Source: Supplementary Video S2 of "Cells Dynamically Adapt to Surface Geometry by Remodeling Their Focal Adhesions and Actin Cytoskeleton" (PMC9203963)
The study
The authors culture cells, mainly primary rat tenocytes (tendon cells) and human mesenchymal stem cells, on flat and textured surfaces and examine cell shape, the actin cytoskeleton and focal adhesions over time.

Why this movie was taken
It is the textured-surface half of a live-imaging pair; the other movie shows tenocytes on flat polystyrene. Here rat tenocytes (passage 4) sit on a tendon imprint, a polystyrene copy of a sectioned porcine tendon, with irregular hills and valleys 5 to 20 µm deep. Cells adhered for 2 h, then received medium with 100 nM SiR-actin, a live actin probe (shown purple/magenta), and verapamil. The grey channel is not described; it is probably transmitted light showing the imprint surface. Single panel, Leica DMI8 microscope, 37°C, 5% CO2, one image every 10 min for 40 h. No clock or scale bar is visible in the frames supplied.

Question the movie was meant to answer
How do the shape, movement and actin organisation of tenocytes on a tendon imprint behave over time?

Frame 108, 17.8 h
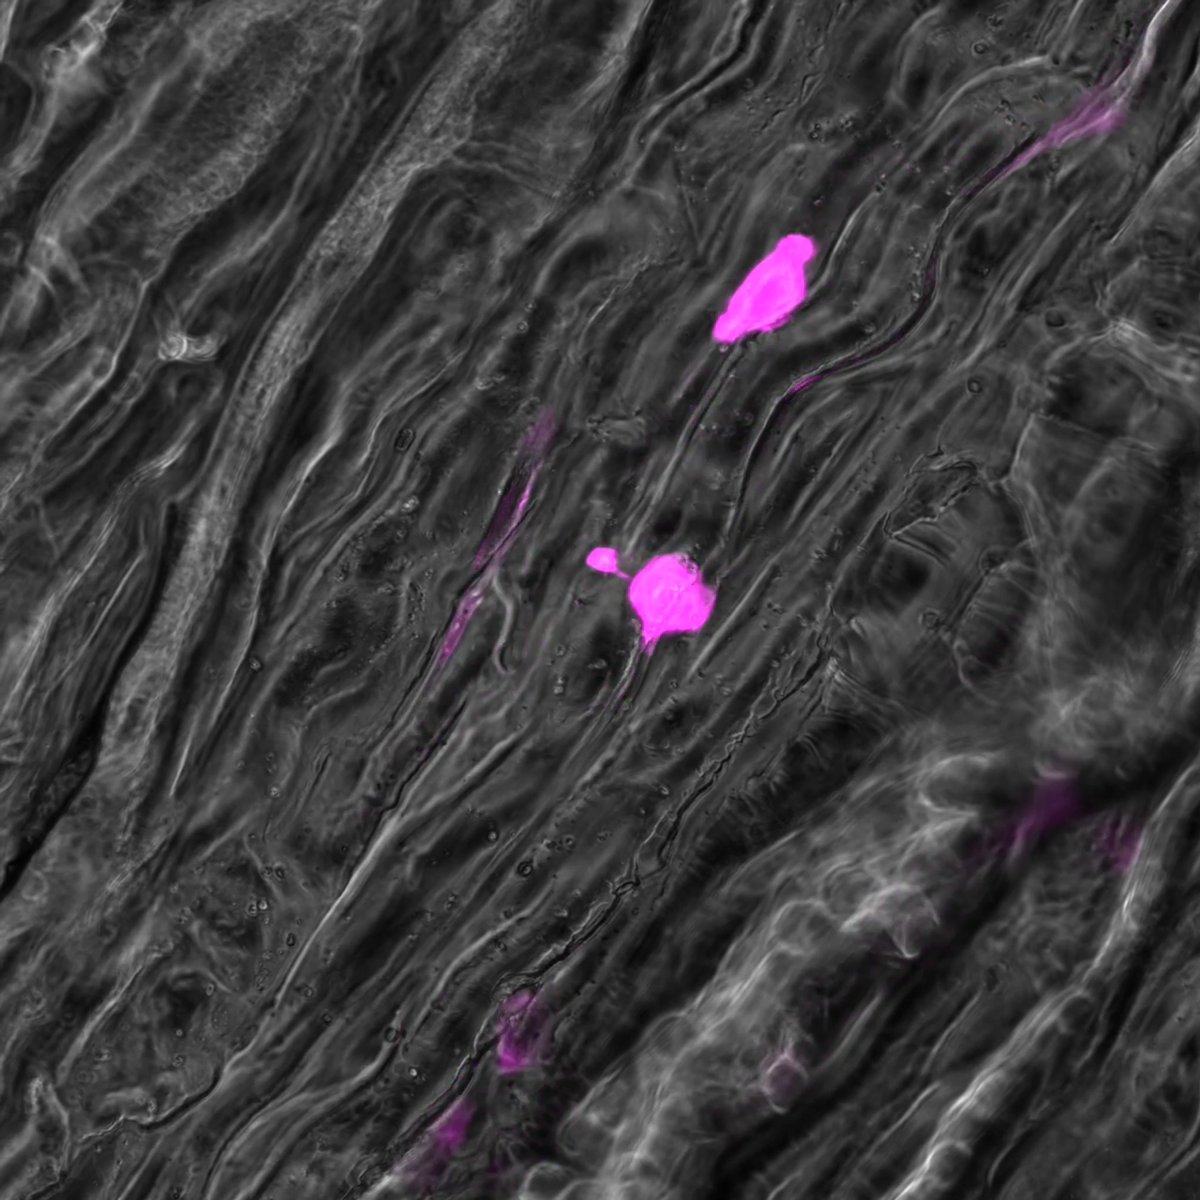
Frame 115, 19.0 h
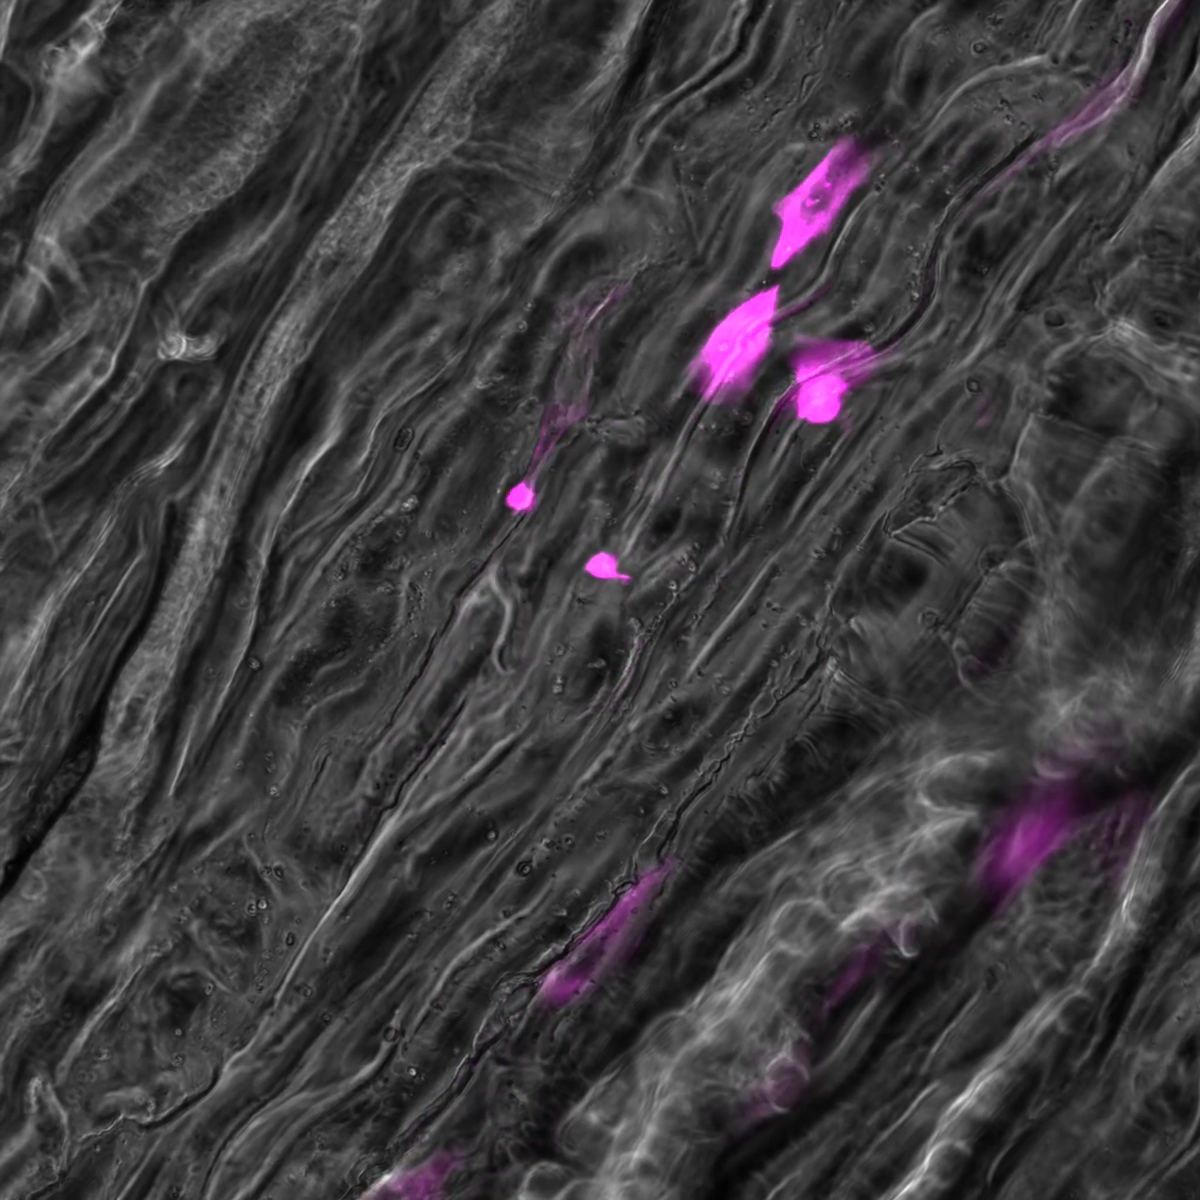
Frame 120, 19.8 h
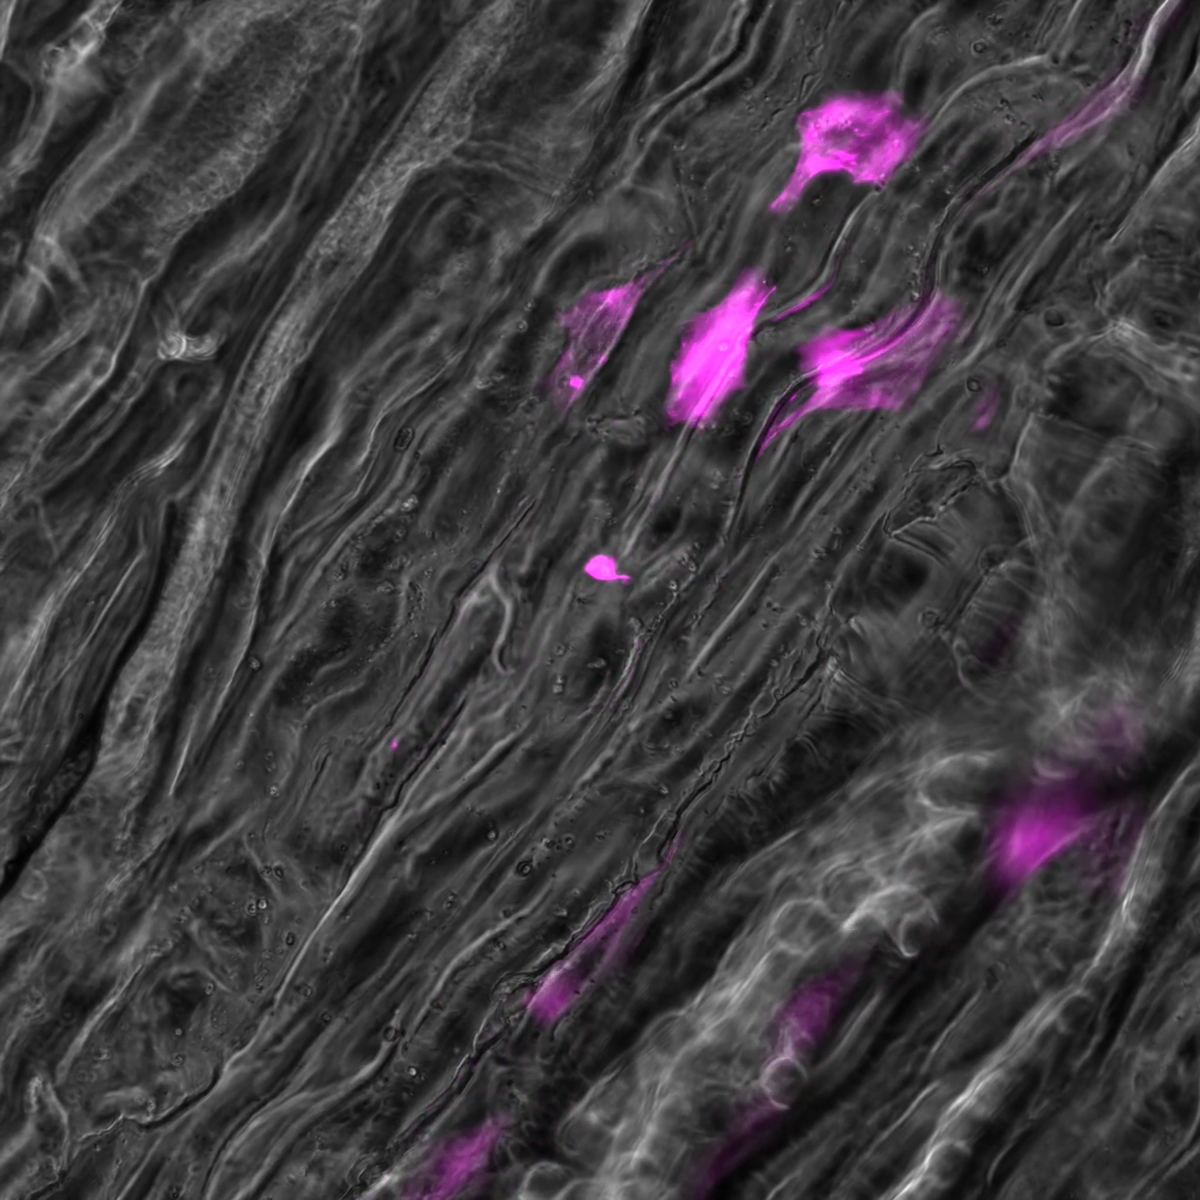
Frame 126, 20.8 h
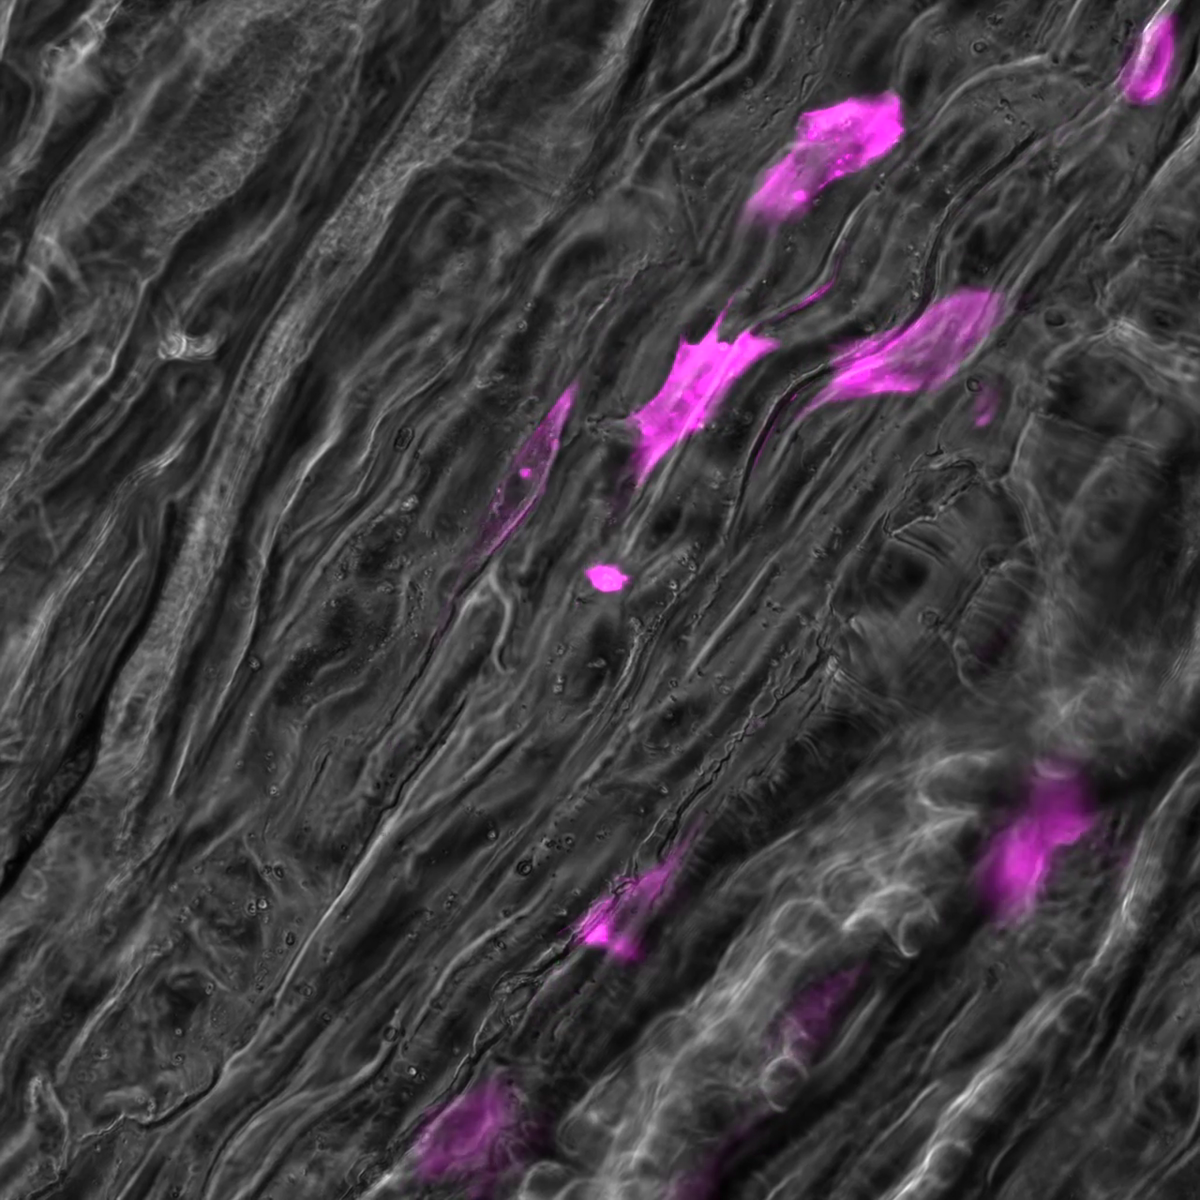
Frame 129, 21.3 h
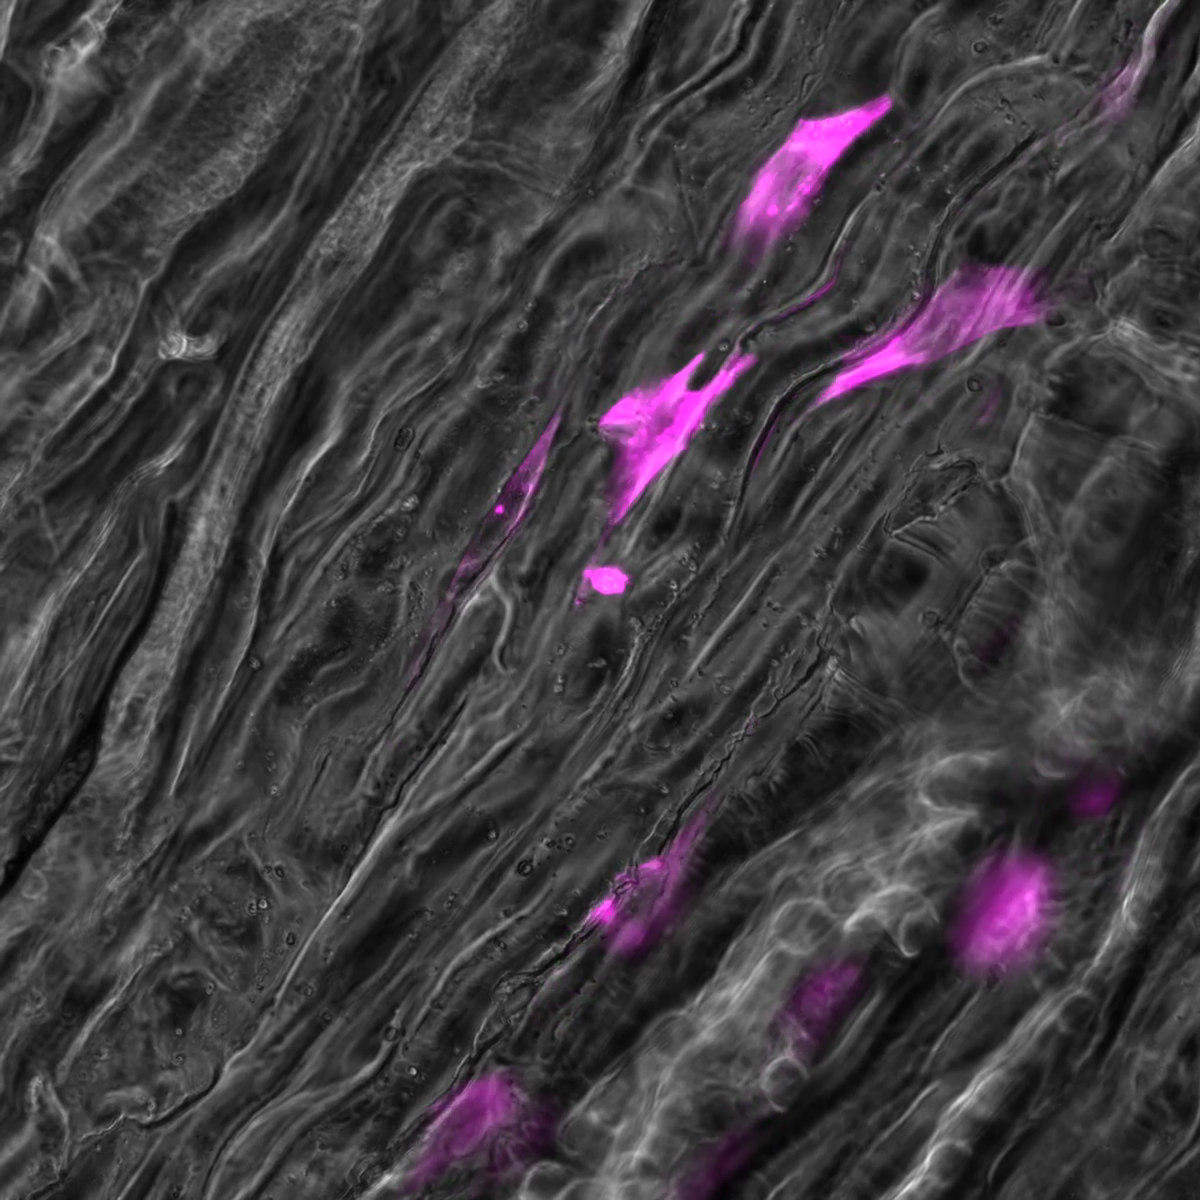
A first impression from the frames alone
A rounded tenocyte travels back to actin traces at its old anchor before respreading. Seen: the central cell is a bright ball at 17.8 h, with actin traces left on the curved ridge. The ball is further up the field at 18.2 h, and by 19.0 h it lies beside the traces, where it respreads. It covers a sizeable part of the field in little over an hour while barely spread. Established: retraction fibres keep rounded mitotic cells attached and guide respreading. Inference: here they may have moved the whole cell body along the relief, so that rounding became relocation to a remembered anchor. Drift, rolling or slipping down a slope are alternatives.

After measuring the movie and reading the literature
One rounded tendon cell travels to a ridge
On a plastic copy of tendon, one tendon cell of six followed through rounding balled up at the lower end of its old outline, then moved nearly 100 µm in about 80 minutes to a ridge where some of its actin had stayed behind, and spread there; what moved it was not tested.

What could not be tested comes first. Nothing in these movies shows the force that moved the cell, thin membrane tethers, or the slope of the surface, and attraction to traces was scored in one event only. The claim is therefore about one cell.

That cell's movement is real. At 17.7 h it is spread in a groove, with a thin process up a curved ridge and a tail below. Ten minutes later it is a ball at the lower end of that outline. In the next 80 min it climbs through its old position to the ridge, about 281 px, roughly 95-100 µm by an eye-matched scale. Stage drift is at most 1 px. It is 1 of 6 rounding events followed on the imprint to go beyond 100 px; four divisions and one other ball moved about 10-60 px. None of five followed on flat plastic did so, although one flat cell drifted about 130 px much more slowly, over 3.5 h.

The remembered-anchor reading is weak. The first step went away from the ridge, and a second trace at the lower end was abandoned. With two directions in a groove, reaching the upper trace is close to a coin toss. Actin between ball and trace is 3-8 in frames 108-110, no more than on the empty ridge later, while the same measurement finds the trace at 44-72 in frames 108-109. Contact comes in frames 111-112 through a pointed protrusion. The cell then spread mostly outside its old body, overlap 0.05-0.16 in frames 115-120.

I prefer active movement along the groove and partly the old track, at about 50%. Stepwise travel, a leading tip and a full stop fit; the cause is inferred. Passive movement stays possible: a nearby fragment jumped about 20 px twice and neighbours changed shape around frames 106-108. The cell did not visibly divide, but a failed division is not excluded.

The passages read in the source paper, and Fig 2, describe valley-directed migration and shape recovery after division, not this event. The nearest paper opened, PMC7614879, already reports retraction-fibre memory guiding respreading. What is left is one undivided rounded cell travelling about three ball diameters on relief, without a demonstrated mechanism.

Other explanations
1. Retraction fibres shorten and pull the ball to its anchor (about 20%). For: a trace persists and the end point matches. Against: no actin above empty-ridge level in the gap in frames 108-110; the first move is the other way; a second anchor was abandoned. Fibres below detection remain possible.
2. Passive rolling, flow or slipping (about 15%). For: rounded cells are loosely held, the relief is 5-20 µm deep, and a fragment and several neighbours moved or changed shape in frames 106-108. Against: direction reverses after frame 108, the fragment and upper rounded cell hold nearly still afterwards, the ball crosses the ridge and stops. Slope was not measured.
3. Mitosis or failed cytokinesis with ordinary respreading (about 12% as the cause of displacement; more likely as the reason for rounding). For: the upper neighbour divides at the same time; two-lobed frames 113-114. Against: no two daughters; the four divisions followed on the imprint move about 10-50 px.
4. Drift, splice or mistaken identity (about 3%). Drift at most 1 px.

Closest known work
Nearest opened: PMC7614879. Same: rounded mitotic cells keep retraction fibres as a memory, and daughters respread along them into the mother's footprint. Differs, and all that is left as new: one cell not seen to divide travels about three ball diameters on relief and spreads mostly beyond its old body.
PMC10165398 (opened). Same: interphase cells round actively after losing adhesion and leave retraction fibres. Differs: enzyme-induced in HeLa; no travel to an anchor in the passages read.
PMC8257581 (not opened; title and abstract opening only): migration guided by long-lived memory of the cell's own changes to its surroundings. Differs, as far as seen: not a rounded cell on relief. Because it was not opened, own-track guidance should be treated as known.
PMC9203963, the source paper (read in passages): valley-guided migration, not this event.

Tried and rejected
Drift (at most 1 px). Visible division of the central cell. A long jump of a flat-surface ball between frames 38 and 49: two different cells. The automatic round-cell step comparison (imprint median 18.4, n=25; flat median 3.4, 95th percentile 14.5, n=248) is pseudo-replicated: the central ball supplies five of the six imprint steps of at least 35 px, long-lived round cells dominate the flat list, and 7 flat steps exceed 18 px, one of 85 px that looks like a linking error. Automatic following lost the low-right imprint ball; a check centroids are used. A brief round object near frame 158 and cells near the top-right edge (frames 58-67, 125-127) were not scored. My earlier wording that flat round cells stay put was too strong and is corrected.

